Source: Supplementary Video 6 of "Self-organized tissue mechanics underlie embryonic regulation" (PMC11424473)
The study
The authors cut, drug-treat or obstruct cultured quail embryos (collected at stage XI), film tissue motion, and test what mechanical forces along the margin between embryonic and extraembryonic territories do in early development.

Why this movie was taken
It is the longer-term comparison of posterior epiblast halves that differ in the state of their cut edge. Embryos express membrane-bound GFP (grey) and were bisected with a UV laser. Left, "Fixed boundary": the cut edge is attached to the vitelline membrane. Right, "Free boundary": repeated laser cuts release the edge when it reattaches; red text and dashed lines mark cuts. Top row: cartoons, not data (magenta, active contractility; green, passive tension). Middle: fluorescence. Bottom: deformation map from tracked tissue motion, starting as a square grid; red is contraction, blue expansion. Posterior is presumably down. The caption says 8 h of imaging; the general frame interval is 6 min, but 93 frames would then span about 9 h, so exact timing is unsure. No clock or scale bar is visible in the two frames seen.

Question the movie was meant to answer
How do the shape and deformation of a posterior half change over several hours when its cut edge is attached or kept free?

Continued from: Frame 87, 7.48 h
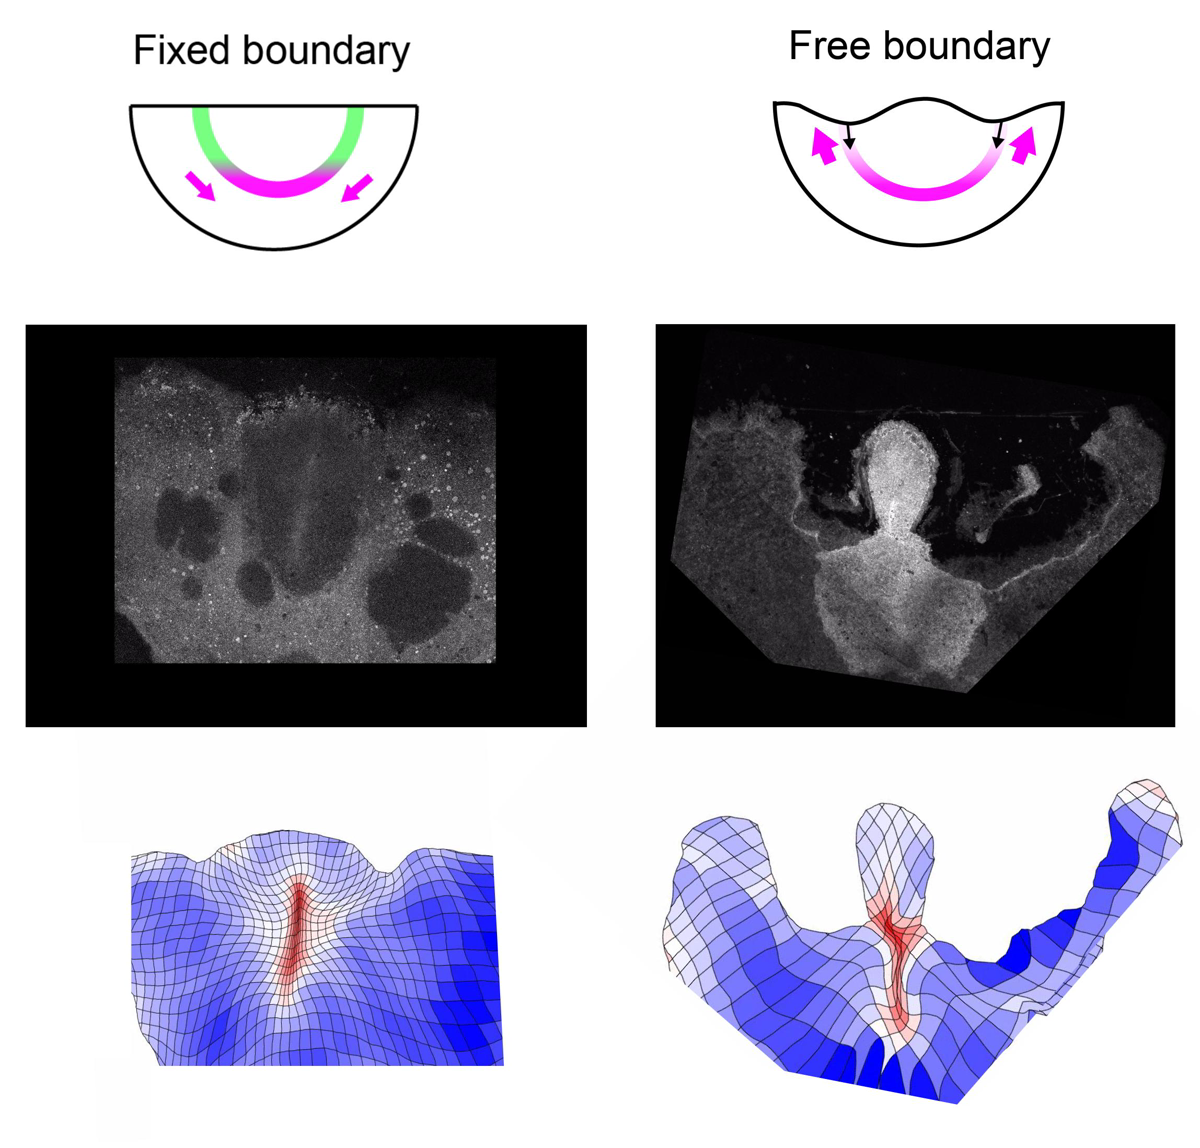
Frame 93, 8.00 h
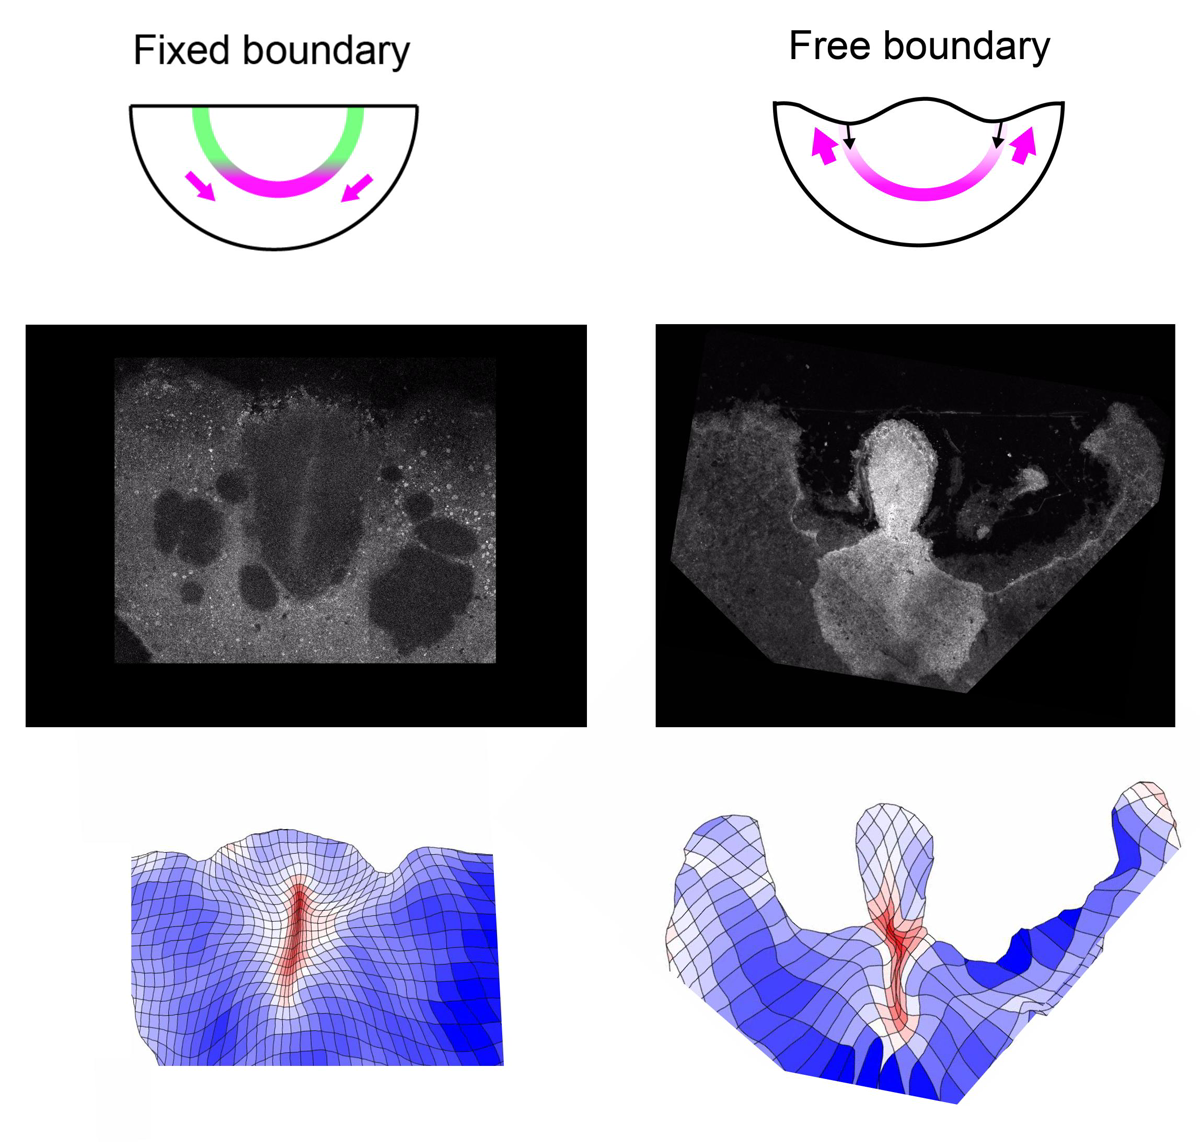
Both halves are close to a mechanical standstill, apart from crawling at the free half's cut edge. In the free half, the dome and stalk barely move and the midline slit gains almost no further contraction. In the larger indentation the dim fringe keeps widening at about its earlier pace, partly because the bright line behind it slips slightly posteriorly. Re-anchored edge cells balancing the margin's pull would produce this near-standstill, but waning contractility would look the same; only another release cut could separate the two.

The tissue strip stranded in the gap by the second cut finishes drawing its bright cord into two knots, one large and one small, while the dim sheet it spread stays on the vitelline membrane. A cord that shortens while its sheet stays spread is probably contracting by its own actomyosin, although cell death in the cord is possible.

The attached half keeps its broad bulge and contracted midline. Its membrane-GFP line persists, which argues against regression of the streak-like axis, and its embryonic oval tapers slightly more clearly posteriorly. The dark flank patches hardly grow, so the process that opened them has slowed too.

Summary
The posterior epiblast half is an epithelial sheet. Work in quail proposes that its actomyosin-rich margin pulls embryonic cells toward the midline, while extraembryonic edge cells crawl outward on the vitelline membrane [PMC9490332]. Both halves started with similar notched outlines.

By 0.78 h the free half was converging, and by 1.74 h its embryonic tissue was a dome pinched at the base, with area loss focused behind it. Edge movement then stalled, on one side later than the other. A second cut, marked at 2.78 h, released the edge. By 3.30 h it had sprung back, leaving stranded strips, and it then drifted more slowly; the neck ended up about half its width before that cut, partly through the lost strips. By 5.39 h the edge had stalled again as a fringe of tissue, probably crawling edge cells, entered the gap, yet the midline kept contracting until about 6.2 h.

The attached half kept its broad bulge but built a narrow contracting midline, with a membrane-GFP line by 4.35 h that kept its contrast to the end. From about 3.3 h its cut edge crept slowly anteriorly. Extraembryonic tissue expanded in both halves. By 8.00 h both were nearly still except for the widening fringe, through renewed adhesion, waning contractility or both.

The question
The movie answers this partly. The change in shape is clear. An attached half keeps a broad anterior bulge, whereas a freed half draws its indentations posteriorly and narrows into a dome on a stalk (0.00, 1.74 and 3.30 h). Both halves lose area along one midline axis while extraembryonic tissue expands (5.39 and 8.00 h), so the free edge mainly adds convergence and edge retraction. The rapid release by 3.30 h ties edge movement to adhesion. In the study's companion 3 h movie, BRA and GDF1 form a narrow midline stripe in an attached half and a broader patch at the base of a SOX3-expressing dome in a free half, so the contracting zones here are probably streak territory.

Total deformation cannot be compared, because the free map restarts, parts leave the field and the edge is poorly tracked. There is one half per condition, and myosin is unlabelled, so changed contractility is not shown.

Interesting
1. Rounded dark patches open in both attached flanks (faint by 3.83 h, clear by 6.43 h) without matching local stretch. Similar patches, separated by bright septa, form in a spreading anterior half in another movie of the study, so they are not peculiar to this specimen. Deep yolky cells may be thinning, or fluid may be collecting beneath the epithelium. Confidence in the cause is low. Optical cross-sections and a deep-cell label would test this.

2. A bright membrane-GFP line stays behind the fringe in the free half (5.39 to 8.00 h). It could be a folded former edge or a contractile cable that persists while cells crawl past it. A stranded strip shows the same pairing of bright cord and dim sheet, and its cord collapses into knots by 8.00 h, which mildly favours contraction. Live myosin imaging and small laser cuts across the line would distinguish these.

3. Embryonic tissue becomes sharply delimited in both halves, but brighter than its surroundings in the free half and darker in the attached one (8.00 h). The intact embryo in a companion movie also brightens centrally, so it is the attached half's dimming that needs explaining; a spreading anterior half dims in a similar way. Edge mechanics may alter tissue thickness or cell packing, but confidence is low because imaging depth could produce the same contrast. Measuring height and cell density in section, with territory markers and several embryos per condition, would test it.

